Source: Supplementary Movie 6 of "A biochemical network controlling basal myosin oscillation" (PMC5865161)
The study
The authors film the follicle cells, the epithelium around the developing Drosophila egg chamber, and study how myosin II at their basal surface is regulated. They combine live imaging, genetics, modelling and optogenetics.

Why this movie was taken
It follows ROCK, a kinase that activates myosin II, together with Rho1, which acts upstream of ROCK. The cell is described as wild type, in a dissected, cultured egg chamber; for ROCK/Rho1 imaging the methods put ROCK-GFP in a rok mutant background to avoid excess ROCK. Confocal imaging at the basal plane, about 1 µm beneath the basal surface. Left panel: ROCK-GFP (green) and Rho1 tagged with a red protein (called RFP or mCherry in different places). Middle: ROCK alone, in grey. Right: labelled Rho1, shown as clean white lines that look like a drawn or processed outline rather than raw signal. One frame per minute, clock printed from 0' to 26'. Scale bar 5 µm.

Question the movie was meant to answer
Where is ROCK in the basal domain relative to Rho1, and does its level or position change over time?

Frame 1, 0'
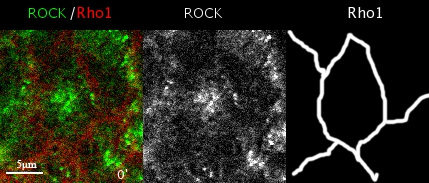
The follicle cells form a one-layered epithelium wrapped around the germline, with their basal surfaces facing the basement membrane. Just inside that surface, actin bundles and myosin II generate tension. In other work on these cells, basal myosin rises and falls over minutes, squeezing the egg chamber so that it elongates. Rho1, when GTP-bound, recruits and activates ROCK; ROCK phosphorylates the myosin regulatory light chain and inhibits myosin phosphatase, so motors assemble and pull. Where and when ROCK accumulates should therefore help set where and when the cell contracts, and this movie tests whether that pattern changes while Rho1 marks the cell outline.

At the start, the central cell holds a loose ROCK cluster a few micrometres across near the middle of its basal domain, away from most of its border, with a few small puncta beside one lateral edge. Neighbours carry their own clusters, some brighter, so ROCK loading differs from cell to cell. Rho1 is weak and grainy, in broad bands roughly along cell boundaries; the clean outline is a tracing and says nothing about Rho1 level. Tagged Rho1 reports total protein, so active Rho1 could still be present medially. One frame cannot tell whether this ROCK cluster is building, fading or stable.

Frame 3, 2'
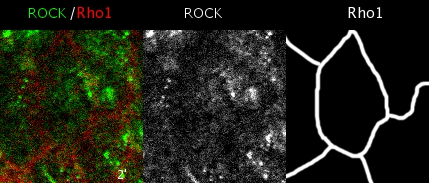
The central cell is losing its medial ROCK cluster: it is already much dimmer at 1' and reduced to diffuse signal by 2', so the earlier cluster was fading. ROCK rises elsewhere meanwhile. The puncta along one lateral edge become a short, patchy streak on the Rho1-rich border itself, and a compact focus appears at 1' and enlarges by 2', beyond that border and so in the neighbour. Bleaching or a uniform focus shift would not easily explain nearby gains and losses together, although local tilt could contribute.

ROCK probably exchanges between the cytosol and the basal cortex, with sites assembling and dispersing within a minute or so as local Rho1 activity or other binding changes. Sliding of the medial cluster to the edge is less likely, because it fades in place. Raw Rho1 stays concentrated along boundaries. It fades in the middle and along the boundaries together, which suggests bleaching or focus rather than a medial loss that could explain the ROCK drop. The tracing varies between frames, so it gives no reliable evidence that the cell relaxed or contracted.

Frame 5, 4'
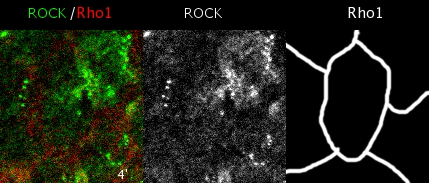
The central cell appears to be loading ROCK onto its basal cortex again, within two minutes of losing its first medial cluster and at a different site. The patchy streak along the Rho1-rich lateral border brightens and lengthens by 3', and by 4' it has become a branched patch reaching toward the middle of the basal domain. The compact focus in the neighbour peaks around 3' and dims by 4', so neighbouring sites are out of step. Raw Rho1 runs between the focus and the central cell, which supports that ownership and argues against a simple focus change. Because the streak lies on the border, the neighbour could supply part of it too.

The patch probably grows by recruitment from the cytosol, perhaps onto active Rho1 and actomyosin bundles, since the streak stays put as it extends. Total Rho1 shows no matching rise, so local Rho1 activation remains possible but unseen. Discrete ROCK puncta in flanking cells persist or sharpen, suggesting longer-lived cortical sites beside the changing patch. The shifting tracing still does not establish contraction.

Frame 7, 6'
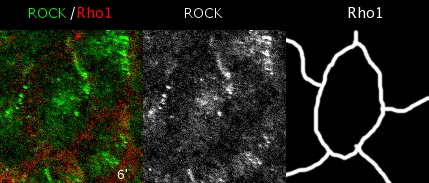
The central cell is spreading ROCK back into the middle of its basal domain, where the first cluster vanished. At 5' the branched patch extends an arm inward that meets a new broad, diffuse cloud. By 6' the arm has gone, leaving a smaller, somewhat dimmer medial patch and a narrow streak on the lateral border. The medial pool therefore builds within a minute and starts to shrink in the next, while the streak persists, probably because recruitment exceeds release only briefly in the middle, whereas more stable actomyosin or adhesions hold ROCK near the edge.

Raw Rho1 runs along most of the streak, so ROCK there sits on the cell boundary, while the medial cloud lies in a Rho1-poor area. Rho1 does not rise with the cloud, so any local cue there is more likely activation than accumulation of Rho1.

The focus across the border disappears, while flanking cells keep their puncta rows. Some now look like short parallel bars, perhaps ROCK along basal actin bundles, though actin is unlabelled.

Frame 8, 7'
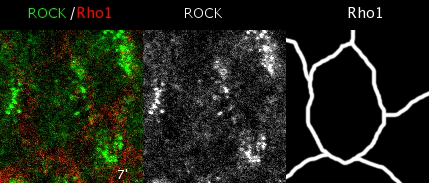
The central cell is now unloading ROCK from most of its basal domain. The medial patch left at 6' has sunk to near background within a minute, and the continuous streak beside the lateral edge has broken into a shorter chain of puncta. I suggested that adhesions or actomyosin held that streak more stably; its breakup weakens this, so the edge pool probably just turns over more slowly than the medial one.

Neighbours move the opposite way. One builds a punctate, partly hollow cluster near the lower end of the central cell, and ROCK in two others becomes denser or brighter. These gains argue against bleaching or uniform defocus, and fit each cell running its own recruitment and release cycle, though uneven tilt could contribute.

Raw Rho1 remains grainy and mostly peripheral, with no clear loss matching the ROCK drop. Falling Rho1 activity, or loss of another cortical binding site, could explain ROCK release, but neither is visible here.

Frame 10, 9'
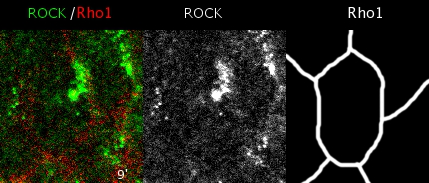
The central cell is reloading ROCK strongly, at the site where the lateral chain of puncta had been left. Diffuse signal fills in around those puncta by 8', and by 9' they have merged into a dense, elongated cluster with a bright focus at its end nearest the cell's middle. The breakup at 7' was thus a brief trough that left a seed for regrowth, not lasting loss of the edge pool. The steeper gain in the second minute would fit self-reinforcing recruitment, with ROCK-driven actomyosin assembly perhaps retaining more ROCK, but myosin is unlabelled.

The neighbours flanking the central cell on its other side and near its lower end lose puncta meanwhile, while another keeps its cluster, so a uniform gain or focus change is unlikely.

Raw Rho1 borders the cluster without a comparable rise, favouring altered Rho1 activity or ROCK binding over bulk Rho1 accumulation. The outline looks slightly narrower, but not beyond the tracing's variability.

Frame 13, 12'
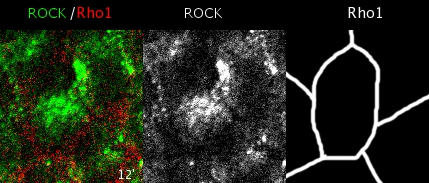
The central cell now carries its lateral ROCK build-up into the middle of its basal domain, giving the largest medial pool so far. Small puncta appear on the medial side of the cluster at 10', a broad cloud joins it by 11', and the cloud is denser by 12', with medial ROCK more than doubled since 10'. The original cluster keeps a bright upper end, so simple redistribution is unlikely. New ROCK is probably recruited from the cytosol, with activation perhaps spreading from the loaded site. This repeats the spread at 5', but more strongly, suggesting pulses of unequal size.

Background ROCK also rises in several neighbours, so focus may contribute, but the dark cortex around the cloud shows that the gain is local. A compact focus just beyond the cell's lower border peaks at 10', then fades.

The two parts of this pool differ in their relation to Rho1. The lateral cluster lies along the Rho1-rich border, whereas the cloud fills the Rho1-poor middle without any clear Rho1 enrichment. Total Rho1 may therefore mark where a pulse starts, but not how far ROCK spreads. The tracing shows no clear narrowing; any contractile response remains unresolved.

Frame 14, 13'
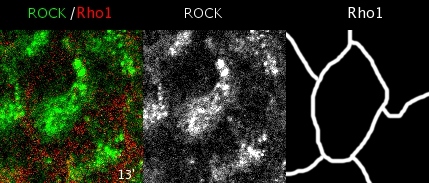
The central cell keeps its ROCK pulse going but moves it. The broad medial cloud of 12' is now an oblique cluster with a sharper margin, brightest at the end farthest from the lateral streak, about 3 µm from the brightest part of the earlier cloud. ROCK in the lower third of the cell rises by about half, while the streak stays joined but dims by over a quarter and breaks into bright beads. The loaded zone therefore advances away from the lateral border. Activation could be spreading across the cortex, or contracting actomyosin could be carrying ROCK with it; one-minute sampling cannot separate these.

Several neighbours load ROCK in the same minute: one builds a dense cluster facing the central cell's unloaded side, and clusters in two others become brighter or denser. These pulses overlap in time, unlike the opposing changes at 7' and 9', so coordination is possible, though sharper focus may contribute.

Raw Rho1 still shows no matching medial enrichment. The traced cell looks more angular, without clear narrowing, and its kinked neighbouring border warns against reading this as a mechanical response.

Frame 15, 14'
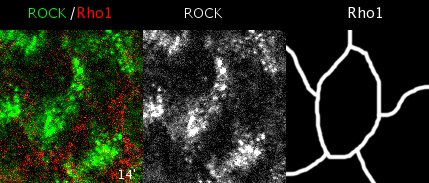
The central cell has just passed the peak of this ROCK pulse and is unloading unevenly. The medial cluster of 13' has thinned to a bright core with a faint, grainy fringe, and the bridge to the lateral streak is breaking into puncta. The core moves about 1 µm farther toward the cell's lower end and brightens slightly there, while total medial ROCK falls by about a sixth. Some inward gathering or an advancing activation front is therefore possible, but the net loss means that release to the cytosol already outweighs new recruitment.

Neighbouring cells do not unload with it. The cell beside the core keeps a compact, bright cluster, and the one near the lower end enlarges its own, so bleaching or uniform defocus is unlikely and the overlap at 13' was only partial.

The traced cell is about 15% narrower, but the lateral ROCK streak and the raw Rho1 border beside it hardly move, so the narrowing is probably tracing variability rather than contraction. Raw Rho1 remains mostly around the cluster, with no loss matching the ROCK decline.

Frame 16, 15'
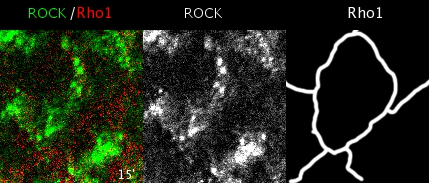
The central cell is still unloading ROCK, mainly from the middle of its basal domain. The bright core left at 14' has thinned into a narrow, broken oblique strand with a few puncta toward the opposite border, and the bridge to the lateral streak is fainter. The streak's beads stay in place along the Rho1-rich border and remain bright, so the medial pool is again emptying faster than the edge pool, probably because fewer or weaker binding sites hold ROCK in the Rho1-poor middle.

The neighbour near the lower end makes its cluster denser, while the one beside the fading core loses some of its own, so cells remain out of step and bleaching is an unlikely explanation.

The traced cell is suddenly about a third wider, but the outline has jumped some 3 µm outside the raw Rho1 border, which still runs beside the beads. This is therefore not relaxation after ROCK release. Raw Rho1 shows no medial change matching the ROCK loss.

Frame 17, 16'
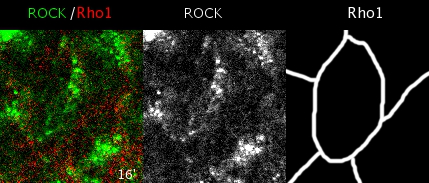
The central cell has nearly emptied the middle of its basal domain of ROCK, completing the large pulse. The oblique strand left at 15' has thinned to a faint trace with a few small puncta. The medial pool took about four minutes to fill, from 9' to 13', and about three to empty, so loading and unloading run at similar speeds. That timing alone does not require a special switch-off step; GTP hydrolysis on Rho1 or disassembly of the actomyosin holding ROCK could both end the pulse, though neither is visible. The lateral streak keeps its bright beads on the Rho1-rich border, again leaving the edge pool as the possible seed for another round.

The neighbours beside the strand and near the lower end also lose some ROCK, so slight defocus may contribute, but the retained streak and the persistent clusters farther away argue that the loss is mostly local.

Raw Rho1 stays grainy and mostly peripheral. The traced cell is about 15% narrower again, now with little medial ROCK, because the outline returns toward the Rho1 border it had overshot.

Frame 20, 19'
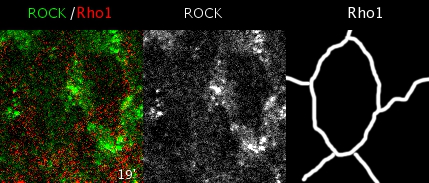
The central cell passes through a ROCK trough and begins loading again modestly. The last oblique medial strand is almost gone by 17', and the lateral chain of beads fades from its upper end. By 18', ROCK is concentrated in a compact focus within that chain, and by 19' diffuse signal surrounds it and extends toward the lower border. The surviving pool again precedes regrowth, supporting its role as a seed, probably through residual Rho1 activity or actomyosin that retains ROCK. Troughs near 2', 7'–8' and 17'–18' suggest pulses without a fixed clock.

The chain now lies well inside the traced border, but raw Rho1 shows that the true border has bowed inward with it: a broad Rho1 band, more than twice as bright as the cell's interior, runs along the chain. The beads are therefore still an edge pool, and may be shared with the neighbour across that border.

The neighbour near the lower end keeps its cluster, and a second accumulates farther up, at or near that cell's far border, while the opposite neighbour retains only a few puncta. Raw Rho1 does not change with ROCK, and traced width barely varies.

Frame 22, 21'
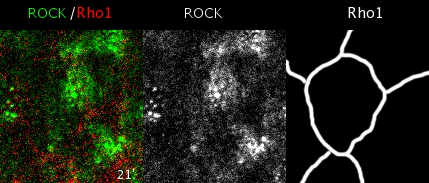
The central cell's lateral site moves from modest reloading into a clear new ROCK pulse, mostly in one minute. The compact focus of 19' loosens at 20' into several puncta with little wider spread. By 21', a dense, grainy cloud surrounds them, several micrometres across and extending medially. The puncta stay bright as the cloud forms, so new recruitment from the cytosol is likelier than dispersal of the focus. A slow start followed by a jump again fits self-reinforcing recruitment.

The neighbour beyond the upper border also brightens its cluster and gains a patch reaching toward the central cell, rising in step with the cloud. The neighbour near the lower end loses its farther-up cluster while keeping the lower one, so ROCK sites apparently within one cell can turn over independently.

The cloud straddles the Rho1-rich band that marks the true lateral border, inside the tracing, so either cell could contribute to it. Raw Rho1 in that band barely changes as ROCK loads. The traced cell becomes wider and shorter with little net area change, giving no sound sign of contraction.

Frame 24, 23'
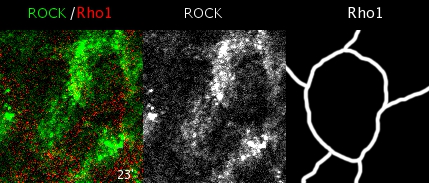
ROCK now loads at two basal sites: along the central cell's lateral border and inside its basal domain. By 22' the cloud from 21' has condensed around a bright lower end, and by 23' it forms a dense column lying directly on the Rho1-rich border. A second, fainter cloud appears by 22' around the small focus near the lower border and broadens by 23' as that focus disperses; it fills the Rho1-poor middle, so it clearly belongs to the central cell. The column stays bright as this cloud forms, so fresh recruitment is likelier than transfer. Recruitment can probably start at more than one site, and the seed need not outlast the growth it precedes.

The column continues into the neighbour's ROCK band, and the two brighten together as an arch around that neighbour's dark middle. Since the tracing lies about 2 µm outside the raw Rho1 border here, the column may belong to the neighbour, the central cell or both. The neighbour near the lower end extends a tail from its persistent cluster.

Raw Rho1 shows no clear rise with either site. The traced cell narrows at 22' and regains its width at 23', so contraction remains unproven.

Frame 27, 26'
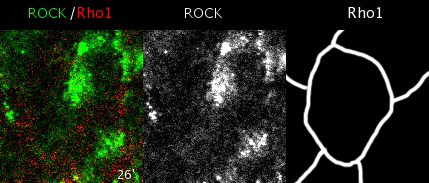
The central cell empties its medial ROCK domain while ROCK on its lateral border stays, so the two basal sites switch off independently. At 24' an oblique strand links the column to the lower cloud, whose signal has condensed toward the lower border. By 25' only a small focus remains there, at or just beyond the traced edge, and by 26' it is gone. The column instead shortens into a dense cluster. Because that cluster lies on the Rho1-rich border, inside the tracing, part or all of it may be the neighbour's, so a shutdown across the central cell is not excluded. Local Rho1 inactivation or actomyosin disassembly probably releases ROCK. A separate compact focus sharpens at the upper border, and the neighbour there makes its puncta row denser, while the cell near the lower end loses its tail.

The traced cell becomes widest at 26', but the tracing then lies almost 3 µm outside the Rho1 border, so its width says nothing about contraction.

Over 26 minutes, ROCK repeatedly assembles and disperses without matching changes in raw Rho1, both along the Rho1-rich lateral border and in the Rho1-poor middle. This favours local control of Rho1 activity or ROCK binding, though neither is measured.

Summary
Follicle cells control basal tension partly through Rho1, which when GTP-bound activates ROCK, which in turn activates myosin II. In the central cell, ROCK assembles and disperses in pulses. A medial cluster at 0' is gone by 2'. A streak on the lateral border then loads and spreads inward by 5', but shrinks to a chain of puncta at 7'. ROCK regrows around those puncta by 9', fills much of the medial domain by 12', and advances toward the cell's lower end by 13'–14'. It empties from the middle by 16', with a trough at 17'–18'. A focus on the same border precedes a new cloud at 21', and a second, medial domain forms by 22'–23'. The medial domain is gone by 26' while the border pool persists. Neighbours gain and lose ROCK largely on their own schedules, which argues against bleaching or uniform defocus. Fresh recruitment from the cytosol, followed by release, probably drives most changes. Raw Rho1 fades across the whole field in the first minutes, then stays steady, without rises or falls that match ROCK.

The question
ROCK level and position clearly change within minutes, and ROCK occupies two places relative to Rho1. One pool lies along the Rho1-rich lateral border, where Rho1 is more than twice as bright as in the interior. The other fills the Rho1-poor middle in pulses, without a clear Rho1 rise. The traced outline hides this: from about 14' it lies roughly 1–3 µm outside the raw Rho1 border on that side, so the lateral pool only appears to be well inside the cell. This pattern partly fits fixed-position data from other work on these cells, where Rho1 activity is enriched at and near the basal junction and ROCK mainly in the middle [PMC5399299]. ROCK peaks near 5', 13' and 23', 8–10 minutes apart. That is slightly longer than the roughly 6.6-minute myosin period reported for these cells [PMC4759631], but three unequal pulses cannot establish a period. Myosin is unlabelled here, and the tracing's jumps cannot show contraction. In a companion movie of ROCK with myosin, myosin follows ROCK by one to two minutes.

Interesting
First, ROCK regrows at the Rho1-rich lateral border at 9' and 18'–21' before or alongside medial clouds, as if junctional Rho1 seeds pulses that then spread inward. Confidence is moderate, because the medial domain at 22'–23' grew around its own focus. Imaging ROCK with a Rho1-GTP sensor and myosin, then locally inhibiting Rho1 at the border, would test this.

Second, the border pool and the medial pool switch off separately by 26'. Because the border pool may belong to the neighbour, confidence that this is control below the cell scale is low to moderate. A membrane marker and mosaic ROCK-GFP labelling would settle ownership, and local optogenetic Rho1 activation would test independence.

Third, ROCK pulses in neighbours are mostly out of step but sometimes overlap, as at 13', and at 21'–23' the border column and the neighbour's band brighten together. Mechanical coupling could align them occasionally, but chance or a structure belonging to one cell is equally plausible; confidence is low. Cross-correlating many cell pairs, before and after laser-cutting basal actomyosin in one cell, would test it.

